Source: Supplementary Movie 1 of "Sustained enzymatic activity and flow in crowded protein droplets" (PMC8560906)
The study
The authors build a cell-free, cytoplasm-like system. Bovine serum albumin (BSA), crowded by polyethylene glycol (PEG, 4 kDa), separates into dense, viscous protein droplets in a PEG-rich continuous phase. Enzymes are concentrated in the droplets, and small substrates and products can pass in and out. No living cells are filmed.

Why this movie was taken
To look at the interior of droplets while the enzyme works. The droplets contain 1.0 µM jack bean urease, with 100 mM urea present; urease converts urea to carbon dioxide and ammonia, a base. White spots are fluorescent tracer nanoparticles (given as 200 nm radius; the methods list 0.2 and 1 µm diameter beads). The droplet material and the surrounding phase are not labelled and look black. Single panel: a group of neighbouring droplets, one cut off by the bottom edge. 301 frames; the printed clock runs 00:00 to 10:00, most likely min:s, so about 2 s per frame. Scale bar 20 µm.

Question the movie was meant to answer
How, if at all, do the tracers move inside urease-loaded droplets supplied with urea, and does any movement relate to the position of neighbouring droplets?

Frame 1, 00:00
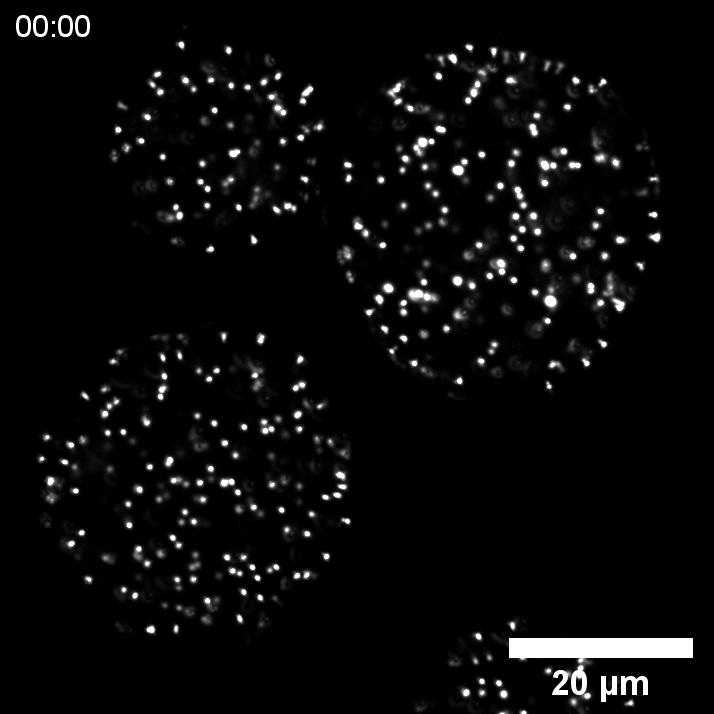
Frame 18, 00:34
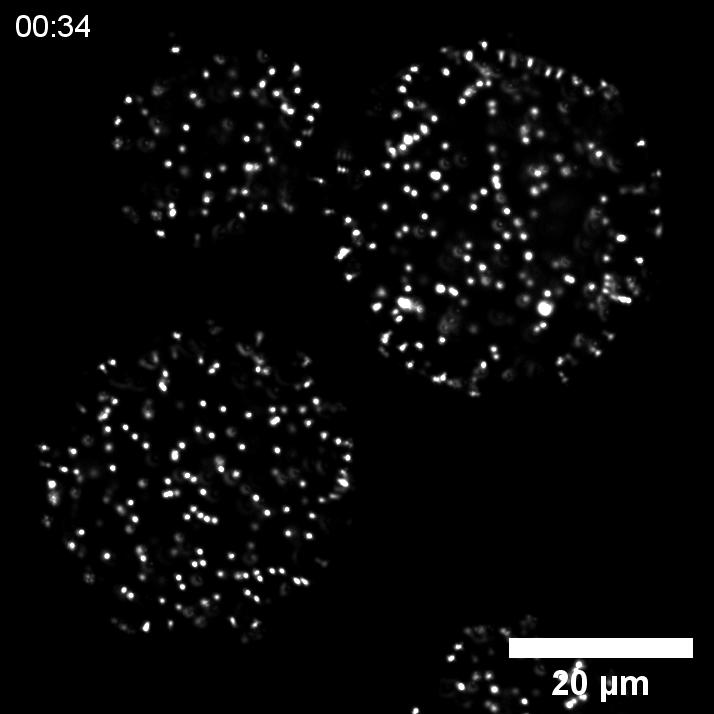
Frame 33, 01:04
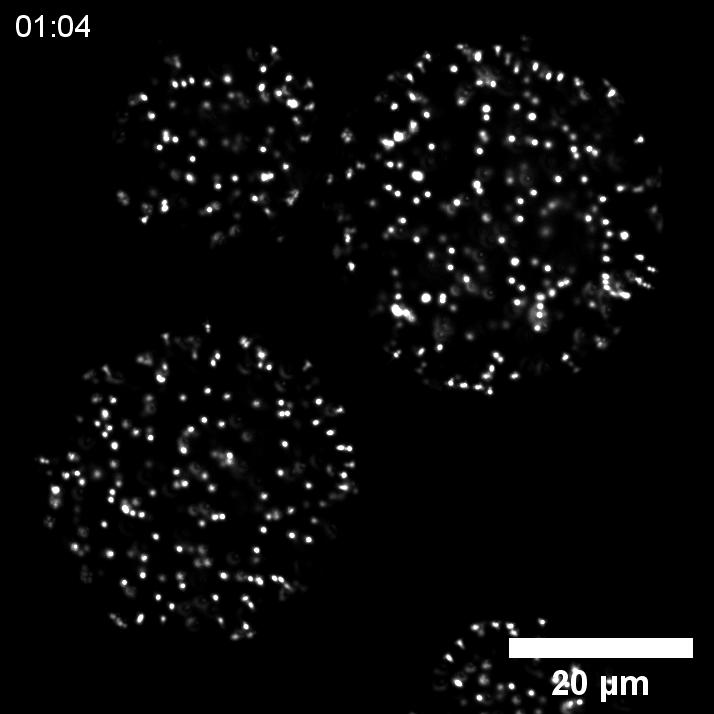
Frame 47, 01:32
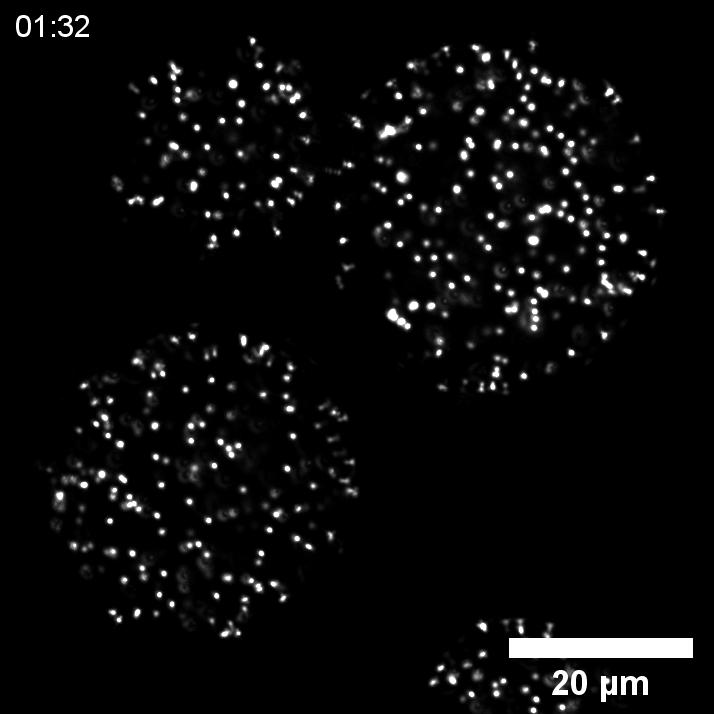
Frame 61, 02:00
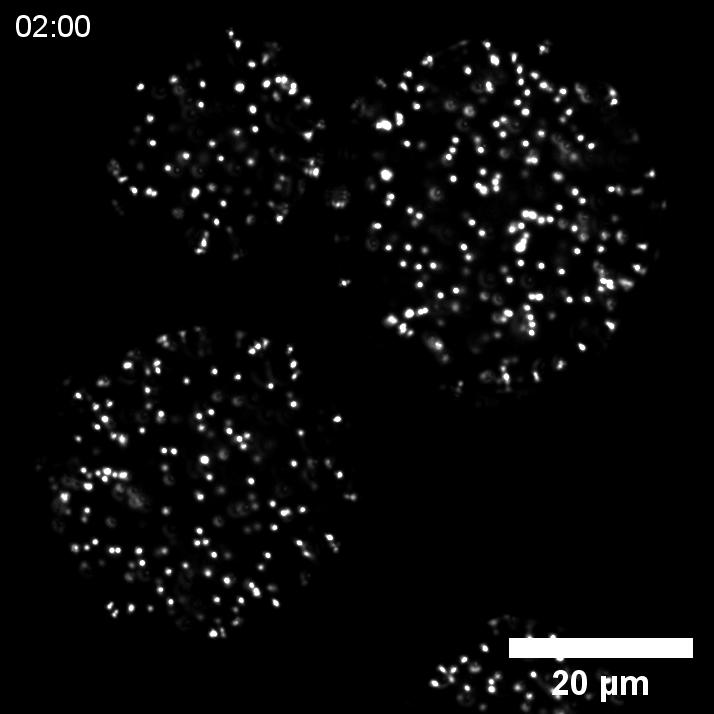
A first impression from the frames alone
Membrane-free protein droplets circulate internally, and each loop points toward the neighbouring droplets. Seen: within 34 s, core beads in the large droplet move collectively toward its two neighbours at about 0.06 µm/s while top and bottom rim beads slide the other way. The small, lower and cut-off droplets show the same core and rim opposition, each along a different direction, for ten minutes, with no whole-droplet travel. Stage drift cannot give different directions in different droplets, and Brownian motion cannot give collective motion. Known: in a viscous fluid this flow must be forced continuously. Inference: urease products shared between neighbours make each surface's tension lopsided, so droplets sense one another chemically and stir their contents without motors, membranes or external pumping. The background predicts catalysis but does not explain directed flow.

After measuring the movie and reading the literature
Enzyme droplets stir themselves toward their neighbours
In three of three fully visible protein droplets that break down urea, the fluid circulates for ten minutes with the middle flowing roughly toward neighbouring droplets and the edges flowing back, an effect the source paper already reports and plots from this same movie.

No control movie exists, so the chemical cause cannot be tested in these pixels; only the flow and its geometry can.

The flow is real. In 3 of 3 fully visible droplets the core moves one way while the side rims slide back. Core speeds are 0.045, 0.062 and 0.046 µm/s in the small, large and lower droplets, and 471 of 471 core tracks run forward. Cross-correlation gives the same speeds and directions, and none of 200 frame shuffles matched its signal. The three directions differ by 77-169 degrees, which excludes drift or one common current. The droplets show no consistent travel. The cut-off droplet is too hidden to count.

The flow points roughly toward neighbours: within 45 degrees of a visible neighbour in 30 of 30 one-minute windows, but between the two visible neighbours in only 21 of 30, because the lower droplet aims slightly outside them. Nearest-neighbour pointing fails by up to 39 degrees. A distance-weighted sum fits within 5 degrees, but only if the mostly unseen fourth droplet is included; without it the errors reach 27 degrees. The small droplet's core appears to slow by half, yet its rim does not, so a shifted optical section is possible.

The best explanation is inferred: basic products from neighbours lower surface tension on the facing side, pulling the surface away and the core inward. The source reports flow only with active urease droplets, flow toward an alkaline pipette, and slower, reversed flow with a neutral one. Its theory gives the surface-tension mechanism the observed sign and bulk phoresis the opposite sign. Against it, the predicted surface-tension speed was 100-fold too high, and droplets this small rise only to about pH 7.5 in the paper's own data. The group's later paper, PMC11082165, supports surface tension, with neighbour-directed flow in pinned droplets and predicted speeds for 93 droplets.

None of this is new. The paper cites this very movie and says flow across each droplet's centre points toward its neighbour. Fig. 3b, d and e plot the same droplets, and Fig. S12 repeats the analysis. What remains is a possible summed-neighbour direction in three droplets, which ordinary diffusion predicts and which would need more droplet groups. I score it low: real, well seen, and the paper's own result.

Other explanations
1. Stage drift or imaging artefact: excluded. Three directions at once, rim opposite to core, two methods, 0 of 200 shuffles. <1%.
2. Brownian motion: excluded; 471 of 471 core tracks forward. <1%.
3. External current, evaporation or a large-scale thermal gradient: should push one common way; directions differ by 77-169 deg. Reaction heating is about 0.8 mK by the authors' estimate. 3%.
4. Bulk diffusiophoresis as main drive: the main text calls the profiles qualitatively similar, but the SI gives it the opposite sign, away from the source. It may reduce speed; as the main drive about 8%. The movie does not measure it.
5. Contact or coalescence of the near-touching small-large pair (gap about 1 µm, beads in it): cannot drive the lower droplet, about 8 µm from both; no bead track crossed. 3% as the main drive; may alter the small droplet's flow.
6. Urea depletion rather than product: the follow-up finds no measurable flow in urea gradients. 1-2%.
7. Chance alignment: unlikely, but only three droplets. My p of about 1e-5 to 6e-5 used a model and a cut-off centre chosen after seeing the data, so I do not rely on it.

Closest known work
PMC8560906 (opened; source): same movie, same observation, same neighbour orientation, same tension explanation plus bulk diffusiophoresis. Left over: speed change and vector-sum direction, both weak.
PMC11082165 (opened, in part): same system; neighbour-directed internal flow in pinned active droplets, swimming toward each other when unpinned, urea alone without measurable flow, Marangoni speeds predicted. Differs in using swimming droplets and separated solutes.
PMC11223496 (not opened; search abstract only): theory of reaction-driven diffusiophoresis of condensates.

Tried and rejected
Nearest-edge neighbour alone: misses by 26, 39 and 6 deg. Cluster centroid: misses by 20, 27 and 7 deg; sum without the cut-off droplet: 3, 15 and 27 deg.
True slowing of the small droplet: not accepted, because its rim kept its speed.
Bead transfer between small and large droplets: no crossing track.
First circle fits were poor (residual 15-26 px) and replaced (3.5-5 px). A single frame shuffle gave one spurious shift in the lower droplet, so 200 shuffles were run.
Cut-off droplet direction: too little visible. Residual bead diffusion not interpreted: it mixes localisation error and shear.
Earlier statement that the movie cannot distinguish the two mechanisms: corrected, since the SI gives them opposite signs.

